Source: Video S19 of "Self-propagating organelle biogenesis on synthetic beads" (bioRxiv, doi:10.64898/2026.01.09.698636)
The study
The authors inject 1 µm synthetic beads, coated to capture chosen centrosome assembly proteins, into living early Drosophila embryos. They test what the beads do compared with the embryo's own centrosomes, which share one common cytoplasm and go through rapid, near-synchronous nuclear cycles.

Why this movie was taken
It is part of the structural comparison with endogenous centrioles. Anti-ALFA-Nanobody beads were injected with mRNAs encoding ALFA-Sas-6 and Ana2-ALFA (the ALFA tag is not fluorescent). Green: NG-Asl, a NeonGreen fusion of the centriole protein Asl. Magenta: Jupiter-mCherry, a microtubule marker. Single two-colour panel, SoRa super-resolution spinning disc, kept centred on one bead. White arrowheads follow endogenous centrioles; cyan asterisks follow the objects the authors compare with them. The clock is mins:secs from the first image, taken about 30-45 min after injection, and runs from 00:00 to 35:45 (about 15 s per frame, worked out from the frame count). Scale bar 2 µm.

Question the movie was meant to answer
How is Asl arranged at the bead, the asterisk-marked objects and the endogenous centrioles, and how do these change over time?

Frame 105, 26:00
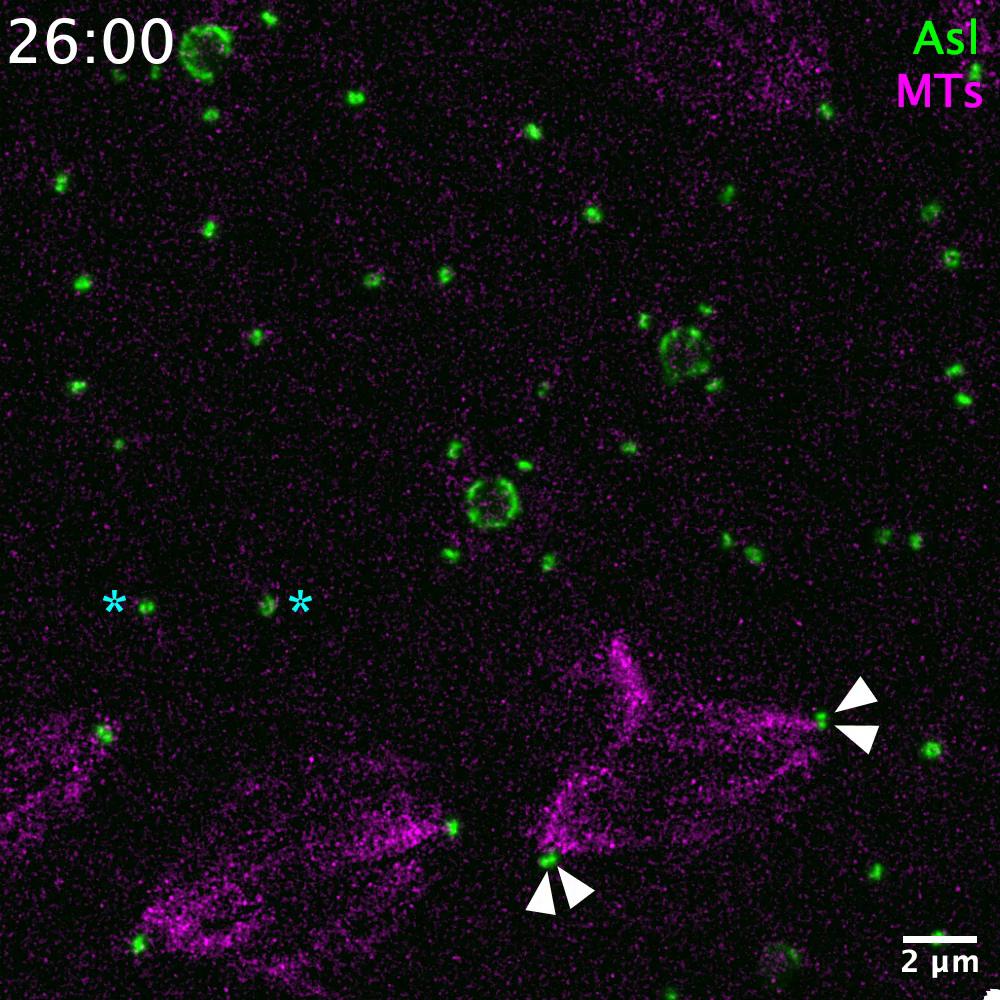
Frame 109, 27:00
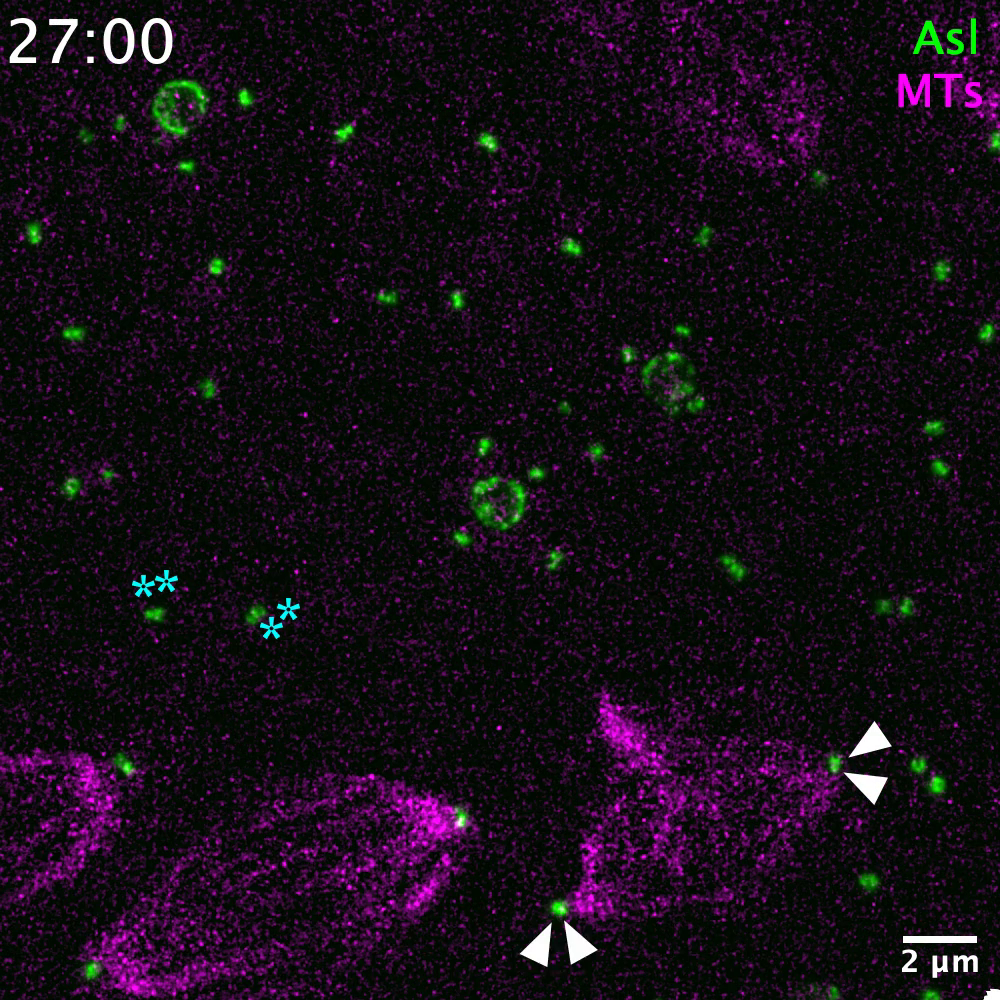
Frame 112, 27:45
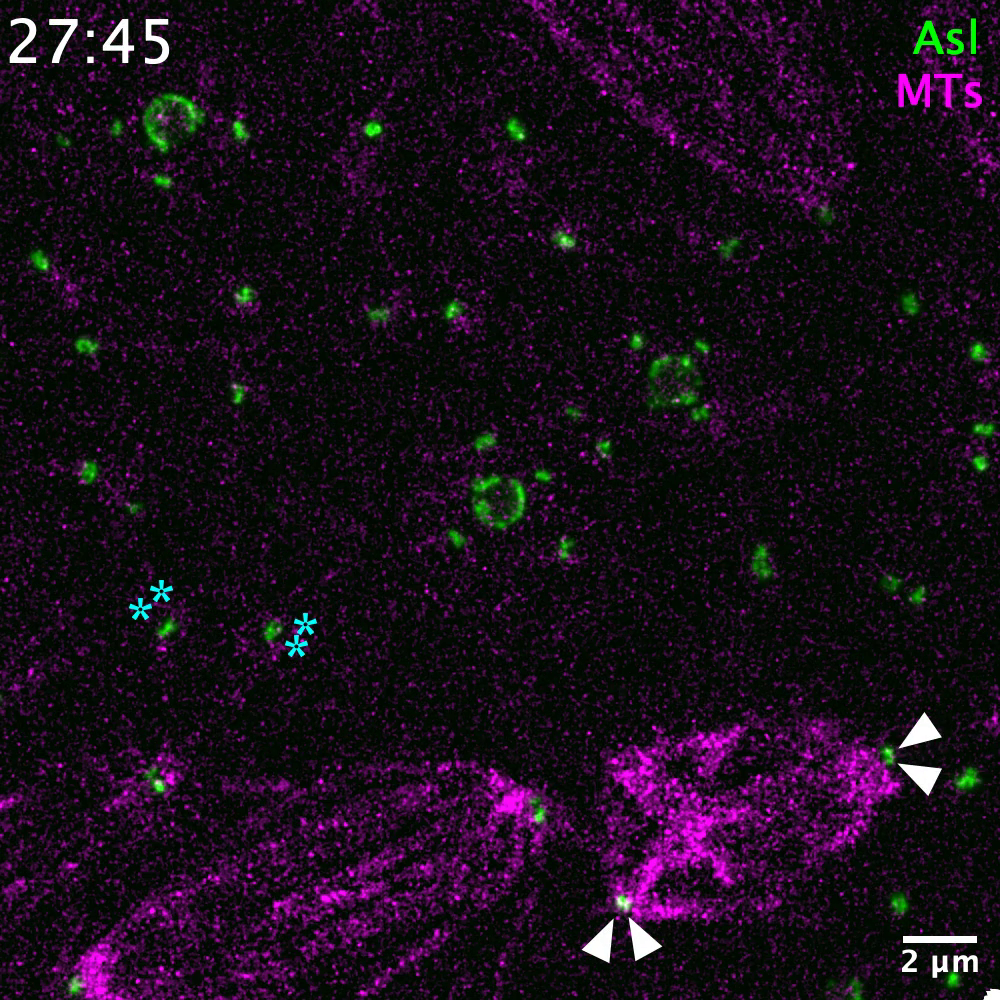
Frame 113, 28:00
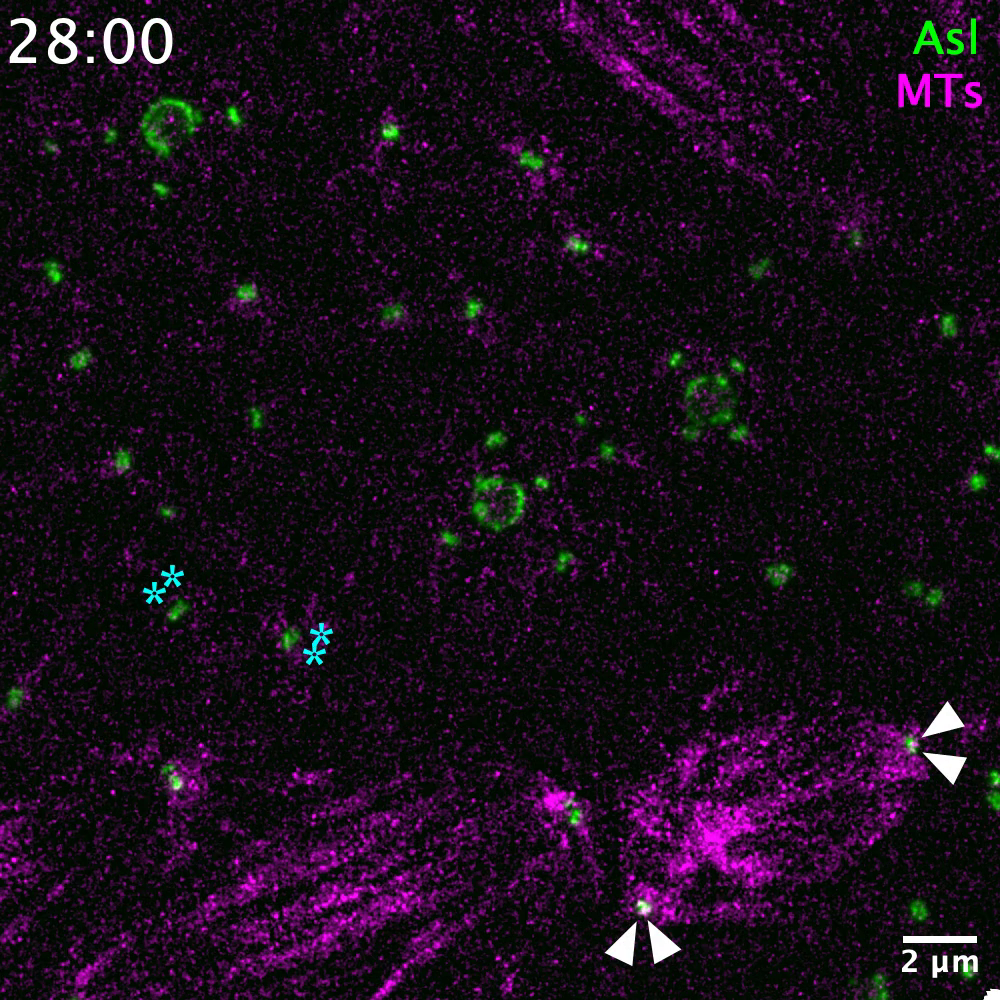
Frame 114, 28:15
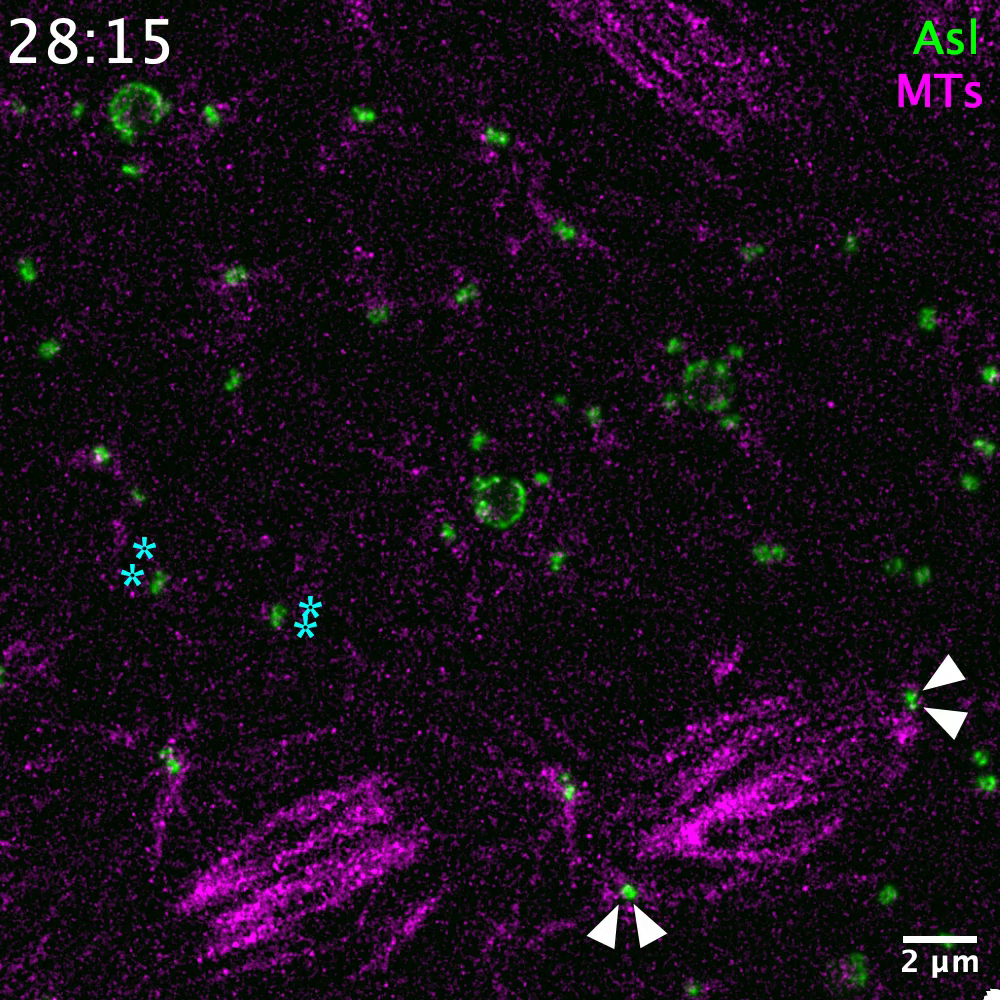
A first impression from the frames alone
A third spindle pole points at a bead-derived focus, then withdraws and sharpens without visible Asl. Seen: a Jupiter haze narrows to within a micrometre of a bead-derived focus at 25:00. It moves away (about 1.3 µm at 25:30, nearly 3 µm at 26:00), yet becomes a tapered, Asl-free pole that lasts until about 27:45. Inference: a weak centriole-like body may start a pole by capturing or nucleating microtubules, after which minus-end motors keep the pole focused without it. If so, starting and maintaining a pole need different things from a centriole.

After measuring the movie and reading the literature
Third spindle arm persists without a visible centriole
In one fly-embryo spindle a third, tapered arm of microtubules stood for about two minutes with no visible centriole at its tip and then folded into a two-poled spindle; it first appeared beside a bead-derived particle, but particles were so crowded that this may be chance.

What cannot be said comes first. This is one event, in 1 of 3 spindles seen whole in the movie. Whether the bead-derived particle caused it is untested, and a chance test weakens that idea. The role of motors, and a centriole hidden above or below the imaged depth, could not be tested.

What is seen is clear. A spindle in the last mitosis grows a third arm. At 25:00 a faint haze has its tip 0.46 µm from an Asl focus released by the bead. By 25:30 there is a bright tapered arm 1.45 µm away; the gap is 2.6 µm at 26:00 and 3.9 µm at 27:00. The arm lasts until about 27:30, has gone by 28:00, and anaphase is bipolar. Asl at the tip stays at 13-14, the background level, while 95% of detected Asl peaks exceed 76. Most of the separation comes from spindle and focus moving apart: the arm loses 1.3 µm of height while the focus ends 2.45 µm further from the spindle axis. The arm brightens and stays tapered, but it does not steadily narrow.

Three results count against a special link. With about 47 foci in view, a random point equally far from the spindle centre lies within 0.46 µm of one in 6.5% of positions, and within 1.45 µm in 41%. After 25:00 no microtubule bridge joins arm and focus, apart from a weak signal in one frame. And the neighbouring spindle shows a short-lived side arm without clear contact with a focus, although a dim one sits near it at the picture edge.

In favour, the paper shows a particle and a bead forming third poles (Fig 3E,F; Videos S8, S9). In S8 the particle sits about 1 µm off a spindle corner before rejoining it. In S15, spindle ends without centrosomes are visible. None of the four other movies with a spindle marker shows an arm that outlasts its particle, and Figs 7, S14 and S15 do not address it.

I put the particle-started pole at about 50%, an arm unrelated to the particle at 27%, and a hidden centriole at 18%; most, but not all, nearby foci stayed in view (23 of 29). Detachment of centrosomes from spindles in fly embryos is already described (PMC3154958), so this is at most a new case of a known kind. Three-dimensional recordings, counting arms near to and far from particles and in embryos without beads, would decide it.

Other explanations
(a) Arm unrelated to the focus: nuclear-envelope corner or chromatin/kinetochore microtubule bundle, about 27%. FOR: the chance figures above; the lower-left spindle throws a side arm on the side away from the central bead at f98-102, with Asl at background there (13-14), absorbed by about f104. AGAINST: faint microtubules at f100-101 converge beside this focus; and a dim Asl focus (77) at the image edge at f97, about 1 µm from the neighbour's arm, means that arm is not a clean negative control.
(b) A centriole or CLiP out of the imaged depth at the tip, about 18%. Depth cannot be tested: I found no statement of whether this movie is one plane or a projection; beads look hollow. AGAINST: tip at background through f103-111; 23 of 29 nearby foci were followed through at least 15 of 16 frames, so most stay in view. FOR: 6 of 29 tracks broke or ended early, some by leaving the analysed area or by tracking error, so loss from the plane is possible.
(c) Registration drift makes the gap, under 2%: tip and focus are in the same frame.
(d) Other, about 3%.

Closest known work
Nearest opened, besides the source: PMC3154958 (passages): in Drosophila syncytial embryos free centrosomes can arise by detaching from mitotic spindles or nuclei. Same: embryo, separation of a centrosome from its spindle. Differs: endogenous centrosomes and polo/PP2A contexts; no persistent third arm in the passages read. Left as new: one possible case with a bead-derived particle, in which the arm outlasts proximity.
Not opened, abstracts only: PMC2719800 (early multipolar spindles, multipolar anaphases very rare, human cancer cells); PMC7328145 (Sas-6/Ana2 particles organise centrosome material); PMC4447278 (acentriolar organising centres in fly cells dependent on Asl); PMC4802056 (HSET-CEP215 links centrosomes to poles).
From memory, untested: fly dynein, Ncd and Cnn mutants and laser ablation leave focused poles without centrosomes.

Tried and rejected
Chance-proximity test: does not establish a special link (6.5% and 41%). It compares with any focus and one spindle only, so it is not a p-value for the arm's direction. Bridge test: no bridge except weakly at f105. Focus-persistence test: 23 of 29, does not exclude an out-of-plane centriole. First tip finder jumped to other objects and was replaced; in a check the f100 points and the higher-threshold f101-102 points fall on the spindle body and were not used, and f112 is unreliable. Sharpening: not monotonic. Neighbour arm as control: inconclusive. S8 frame 35 gap of 5.33 µm is a segmentation failure; frames 36-37 give 0.9-1.2 µm before the CLiP rejoins. Could not be run: depth, polarity, PCM, motors, embryos without beads.

